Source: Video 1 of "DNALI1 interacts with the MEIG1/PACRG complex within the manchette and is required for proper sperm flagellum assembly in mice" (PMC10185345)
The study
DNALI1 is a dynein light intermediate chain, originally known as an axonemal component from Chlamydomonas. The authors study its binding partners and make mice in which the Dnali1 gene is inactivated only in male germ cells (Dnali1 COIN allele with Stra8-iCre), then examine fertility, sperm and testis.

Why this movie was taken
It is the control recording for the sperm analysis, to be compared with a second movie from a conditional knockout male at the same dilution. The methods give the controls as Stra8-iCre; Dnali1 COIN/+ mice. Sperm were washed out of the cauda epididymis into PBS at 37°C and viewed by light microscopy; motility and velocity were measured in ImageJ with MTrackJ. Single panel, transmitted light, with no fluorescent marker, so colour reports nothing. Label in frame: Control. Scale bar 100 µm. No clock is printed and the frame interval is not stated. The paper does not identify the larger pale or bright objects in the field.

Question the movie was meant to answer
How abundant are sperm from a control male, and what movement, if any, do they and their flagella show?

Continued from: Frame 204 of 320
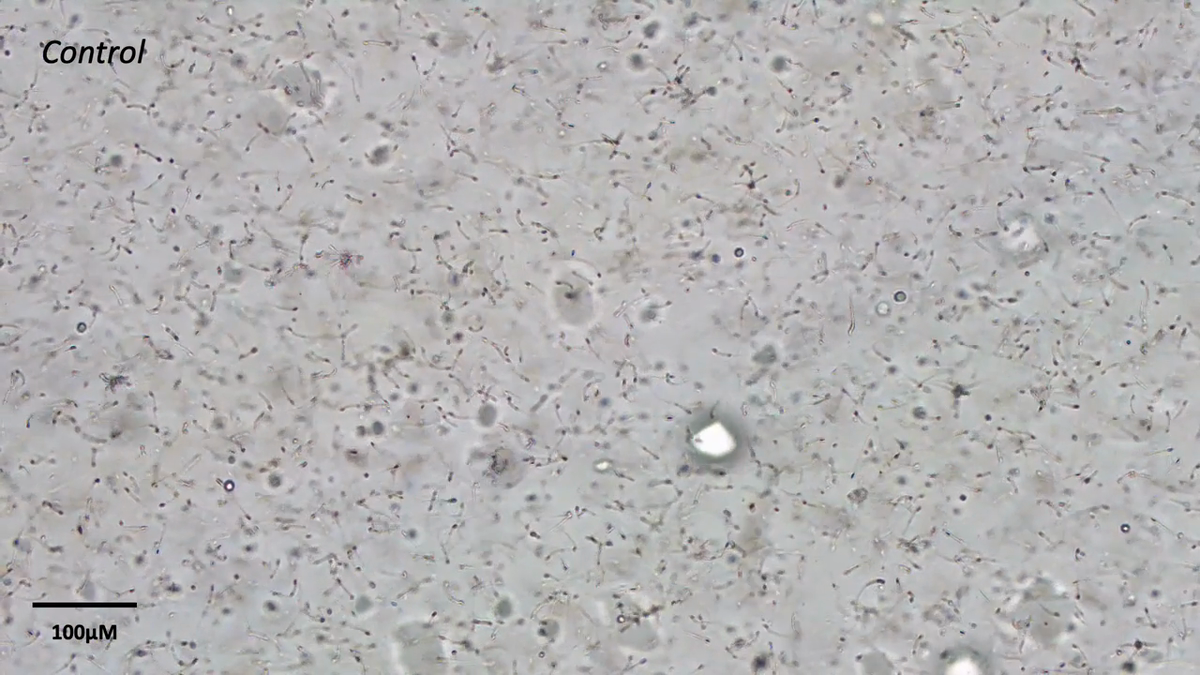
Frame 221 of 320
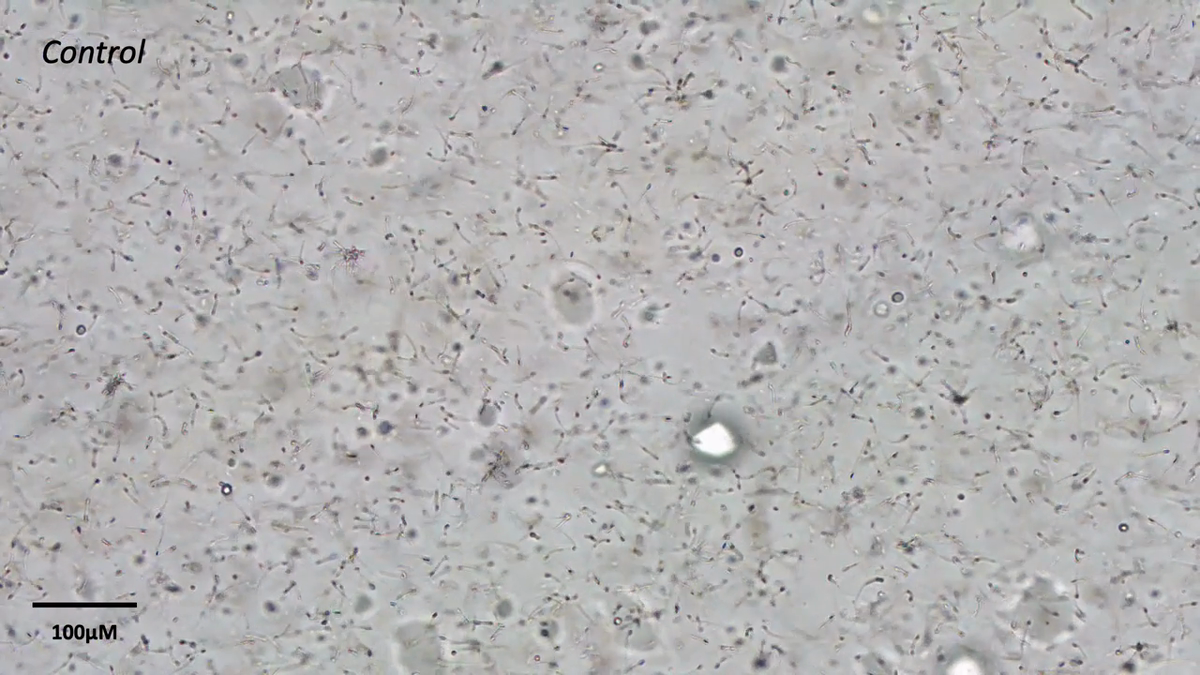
The small tangled clump in the left half is still being driven by its own flagella. Its tails fan outward, swing to one side, then draw in around a dense core, and the core advances another 10 µm along the course it has held throughout, now about 90 µm from where it began. Round particles have drifted only a small part of that distance, so unequal thrust on a free or loosely held group fits best.

Free sperm move faster. Beyond the large bright body, one head travels about 23 µm in eight frames along a nearly straight path, close to 3 µm per frame. Progressive swimming of this kind needs bends that keep travelling along an unattached tail, so at least some of these control cells have working axonemes.

The broad clump near the large bright body goes from a blurred mass to separate dark tails splayed at its edge, probably because tails beat or tilt into focus. The drawn-out clump ends thin and open, while the clump beside the hairpin-folded cell splays, compacts and slants. Abundance looks unchanged.

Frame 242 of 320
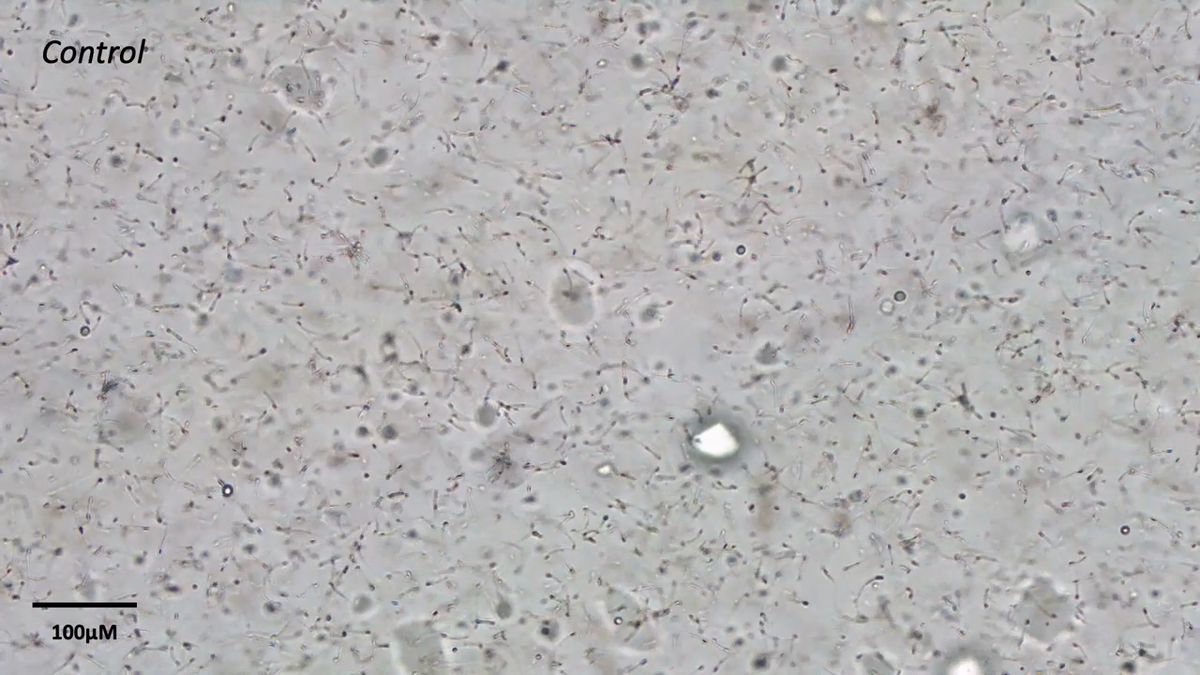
The clumps are still beating, but less of that work now becomes travel. In the left half, the small tangled clump loosens from a compact mass into a core with radiating tails and moves only about 4–5 µm, half its earlier step. Tails spread more evenly around the core would cancel one another's thrust, or the group may have met neighbours or the glass. The drawn-out clump changes from a dark, spiky mass to a flatter, paler one and shifts slightly, while the clump beside the hairpin-folded cell goes from compact to slanted and extended, moving about 5 µm.

Single sperm have not slowed in the same way. Near a large dark round body, one head advances roughly 18 µm in eight frames with its tail behind it, so the clump's slowing is local rather than a sign that the sample is running out of fuel.

A small round particle sways a few micrometres and returns, while two darker bodies stay put, so local stirring by the beating cells is probably added to the weak drift. Sperm remain abundant.

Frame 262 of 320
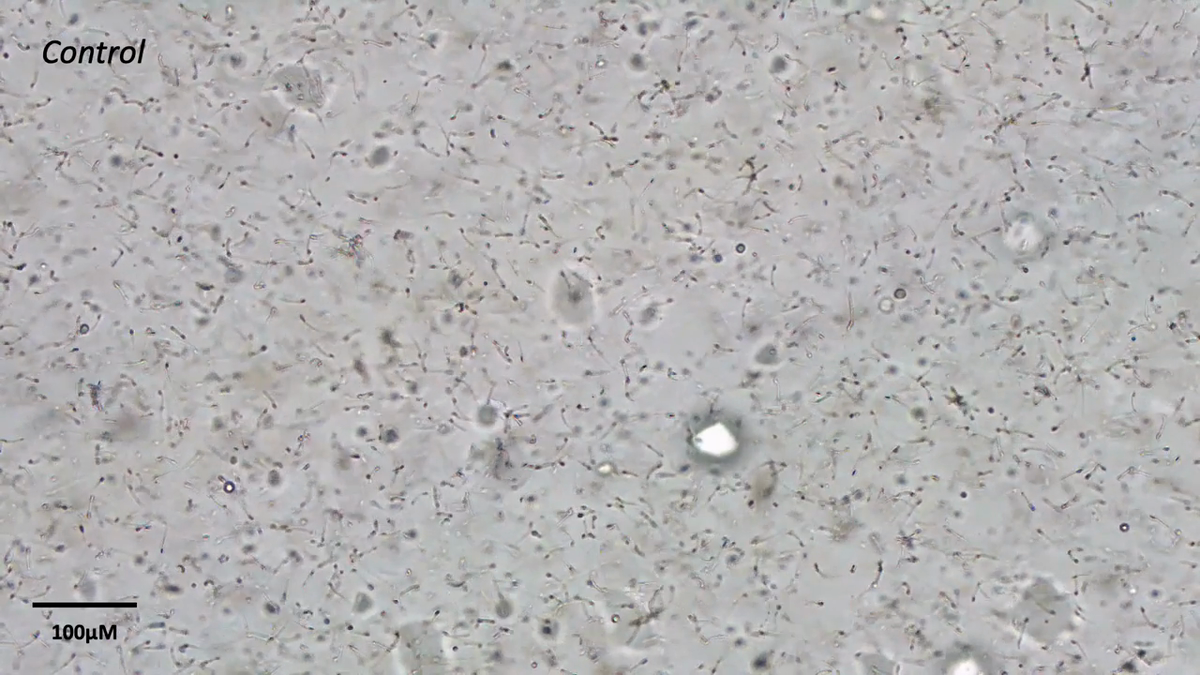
A held sperm shows its flagellum at work. The dark-headed sperm beside the small bright particle has kept its tail in a wide curve; now the curve opens, the tail straightens, and it then bends the other way while the head swivels, all within about a dozen frames. Such reversal is the basic stroke of a beating axoneme, with dyneins sliding doublets on one side and then the other. Its long pause before this shows that a still sperm can be intermittently active rather than dead.

The drawn-out clump in the left half lengthens into a dark, slanted mass, shortens, splays sideways, then draws into a narrow, upright form, but its centre moves only a few micrometres. Its changes therefore come from bending, turning or tilt through focus rather than travel. The small tangled clump keeps its radiating tails and moves about 4 µm. The clump beside the hairpin-folded cell goes from slanted to flat and compact, and the broad clump near the bright body loosens.

Activity rises and falls locally without running down, and abundance looks unchanged.

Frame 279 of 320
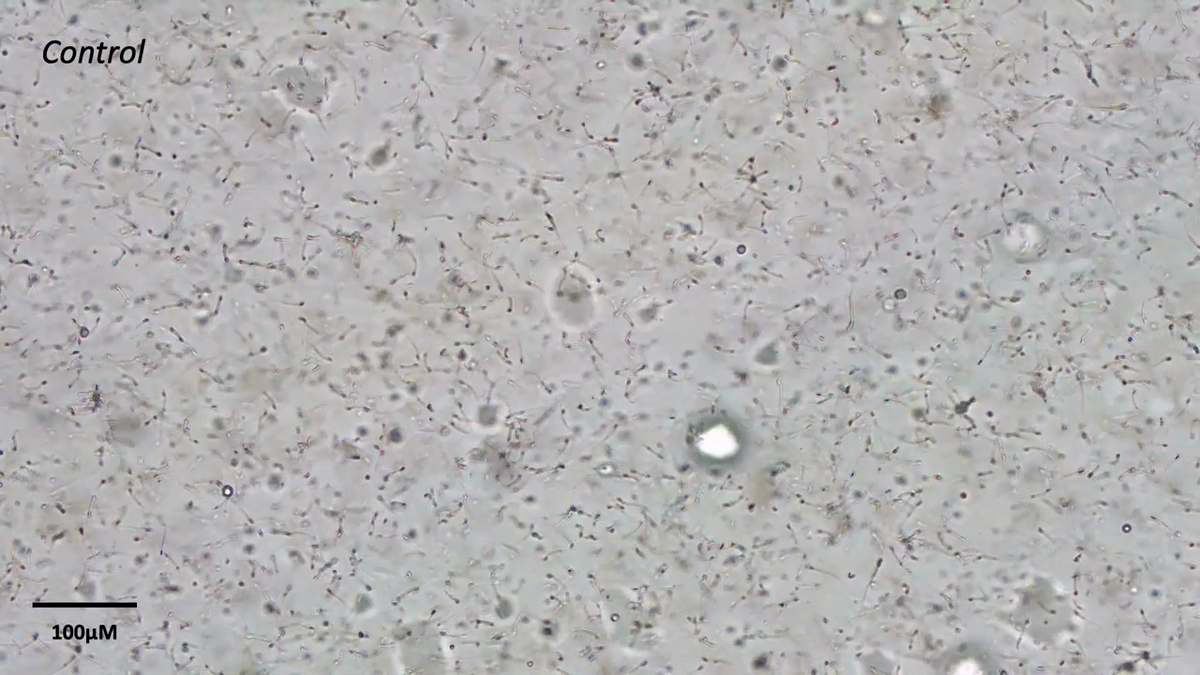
A free sperm can be followed through a whole turn. Below the large bright body it swims a short way, bends its tail into a tight hook, swings its head round and sets off the other way, moving about 26 µm in eleven frames. A strong one-sided bend is how a flagellum steers, so this cell is changing course by its own beat.

Below the star-shaped group, the dark-headed sperm keeps its head nearly in place while its tail swings across and takes an S shape, with the bend moving along it. This tail is beating against a held head, not simply tilting into focus.

The clump beside the hairpin-folded cell goes from an open star to a compact mass, throws arms out to different sides, and ends dense with short projections; its core moves roughly 5–10 µm while nearby round particles shift 1–2 µm. The hairpin cell keeps its shape and the star-shaped group changes little, so activity is patchy. In the left half, the drawn-out clump ends narrow and upright. Abundance looks unchanged.

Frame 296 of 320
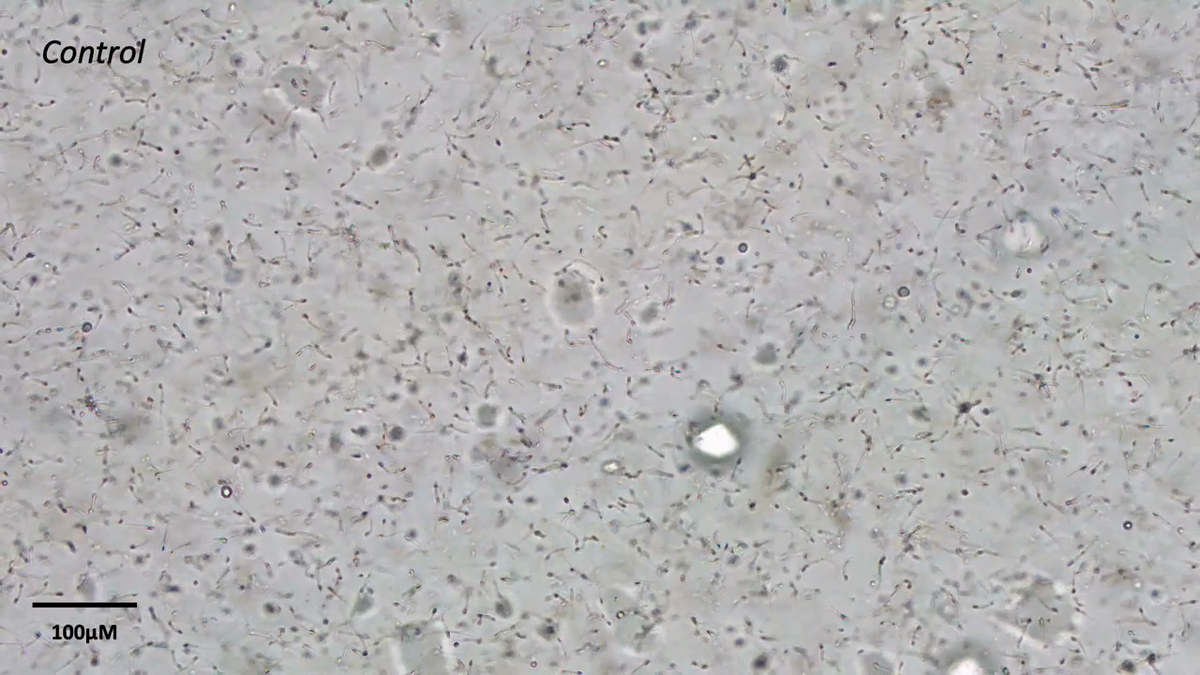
The drawn-out clump in the left half is active again, its sperm still bending and turning it. From separate dark pieces it forms a curved, roughly upright mass, contracts, forks at one end, then swings into a slanted streak and thins. Its centre stays nearly still until the end, then shifts by very roughly 15 µm, though part of that reflects its changing outline. A small round particle nearby sways only a few micrometres and returns, so unequal flagellar pull fits better than drift. Some of the paling could be tilt through focus.

The small tangled clump briefly darkens, then looks looser and paler as it moves a few micrometres, while the clump beside the hairpin-folded cell opens from a dense mass into a core with thin arms and hardly moves. Its travel has slowed, although its arms still work.

In the open space between clumps, single sperm go on swimming; one head with a trailing tail advances a few micrometres with each frame or two. Activity keeps shifting among cells and clumps, with no general decline, and abundance looks unchanged.

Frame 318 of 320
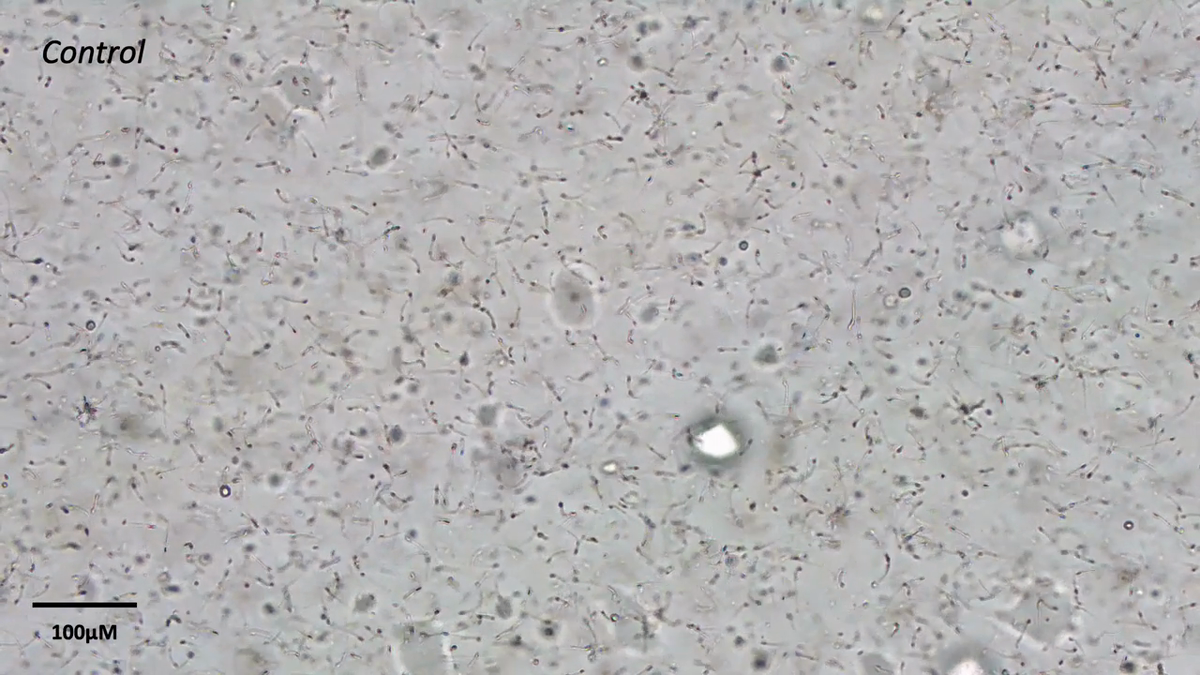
The control sperm end as they began, abundant and mostly in motion, with a minority held in place. Near the upper edge, one head travels about 18 µm in eleven frames, and the dark-headed sperm beside the small bright particle again reverses the curve of its tail while its head stays in the same neighbourhood. Both are direct signs of a working flagellar beat.

The clump beside the hairpin-folded cell hardly travels now, but its arms change from an open star to a flatter mass, spread again, and draw in. A compact dark clump near the upper edge is star-shaped at first, contracts and splays repeatedly, and shifts by roughly 10 µm; it was already there at the start of the interval, so it has not just assembled. The hairpin cell is unchanged, and round particles shift at most a few micrometres.

Persistent beating makes a general motor failure unlikely in this control. The followed cells move about 2–3 µm per frame, but without the frame interval that is not a speed, and this movie alone cannot show what DNALI1 contributes.

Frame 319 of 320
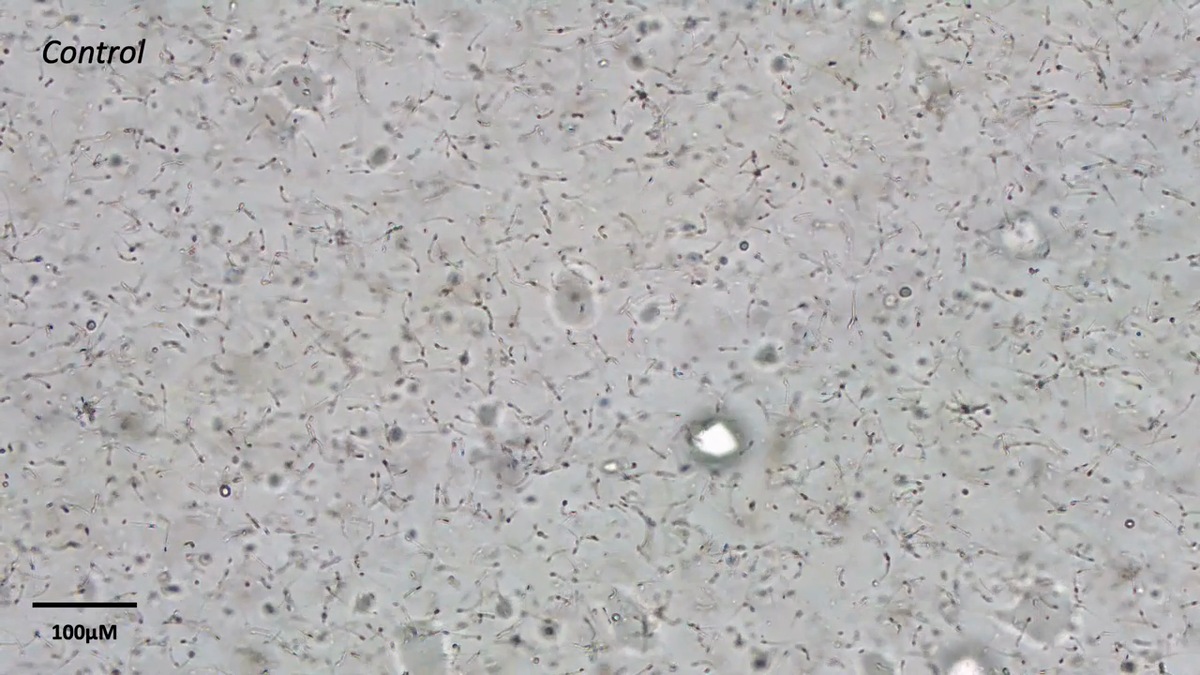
Across a single frame step, the control sperm move so little that most can be matched, which is why their short paths are real rather than chance alignments. In the clump beside the hairpin-folded cell, the core stays put while its arms shift slightly; the round particle touching it does not move, so drift cannot explain the change. The clump near the upper edge spreads its heads a little around a fixed centre. The dark-headed sperm beside the small bright particle keeps almost the same curve, because one stroke takes about ten frames.

The hairpin cell and the star-shaped group are unchanged. Between these cells, many heads and tails differ by a micrometre or more, and some blur or sharpen as they turn through the focal plane. Swimming sperm are therefore common in this control. With the frame interval unknown, their speed still cannot be given in micrometres per second.

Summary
Cauda sperm are stored nearly quiescent, and dilution lets ATP-powered axonemal dyneins bend the flagellum. The control sample holds many hundreds of sperm, mostly single, with some clumps. Frames 1–49 are one held image, so motion can be judged only from frame 50. From then on most cells move: only about a fifth of dark head-sized spots, round particles included, keep their place over 40 frames. Held sperm reverse the bend of their tails (frames 50–66, 250–262, 268–277), and free sperm swim and turn (206–214, 268–281).

Clumps beat and travel too. The small tangled clump covers about 90 µm on a steady course by frame 221, then slows. The clump beside the hairpin-folded cell moves 50–60 µm the opposite way by frame 318. Free round particles drift only about 10–17 µm, so unequal flagellar thrust fits better than flow. Neither abundance nor activity declines.

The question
The movie largely answers this. Control sperm crowd the field throughout, with about the same number of dark heads from frame 50 to 319, although a count per millilitre would need the dilution and chamber depth. Most are motile: bends pass along tails, heads swing about held points, and followed swimmers advance about 2–3 µm per frame over 15–25 µm. The frame interval is unknown, so velocity and beat frequency are not available, and cells turning out of focus prevent an exact motile fraction. In the knockout movie, measured the same way, about eight or nine in ten dark spots hold still, there are visibly fewer sperm, and round particles are more numerous. Many of the still spots there are particles, so the contrast is strong but not an exact comparison of sperm.

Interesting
1. Sperm clumps travel in different directions, far beyond particle drift, but more slowly than single swimmers. Tails pointing in many directions probably cancel most thrust, as reported for large Peromyscus sperm aggregates (PMC4123693). I am confident of the movement, less so of the mechanism. Counting sperm per clump against its speed, and repeating with a reversible dynein inhibitor, would test it.

2. A minority of sperm stay still among active ones. One paused with a curved tail for tens of frames and then beat again, so stillness need not mean death. Sticking, low fuel or weak activation in simple PBS could also contribute; mouse sperm without nutrients stop within 30–40 minutes yet stay alive (PMC10466171). Viability dye, albumin-coated chambers and bicarbonate medium with energy substrates would separate these.

3. One sperm kept a hairpin-folded tail throughout and shifted about 10 µm, much as nearby particles did, so it was probably drifting rather than stuck. This could reflect osmotic swelling, a retained cytoplasmic droplet or a weak midpiece–principal piece junction. Confidence is low, because it is one cell at low magnification. Scoring folds across osmolarities and in sperm fixed straight from the cauda, with annulus (septin) staining, would distinguish them.

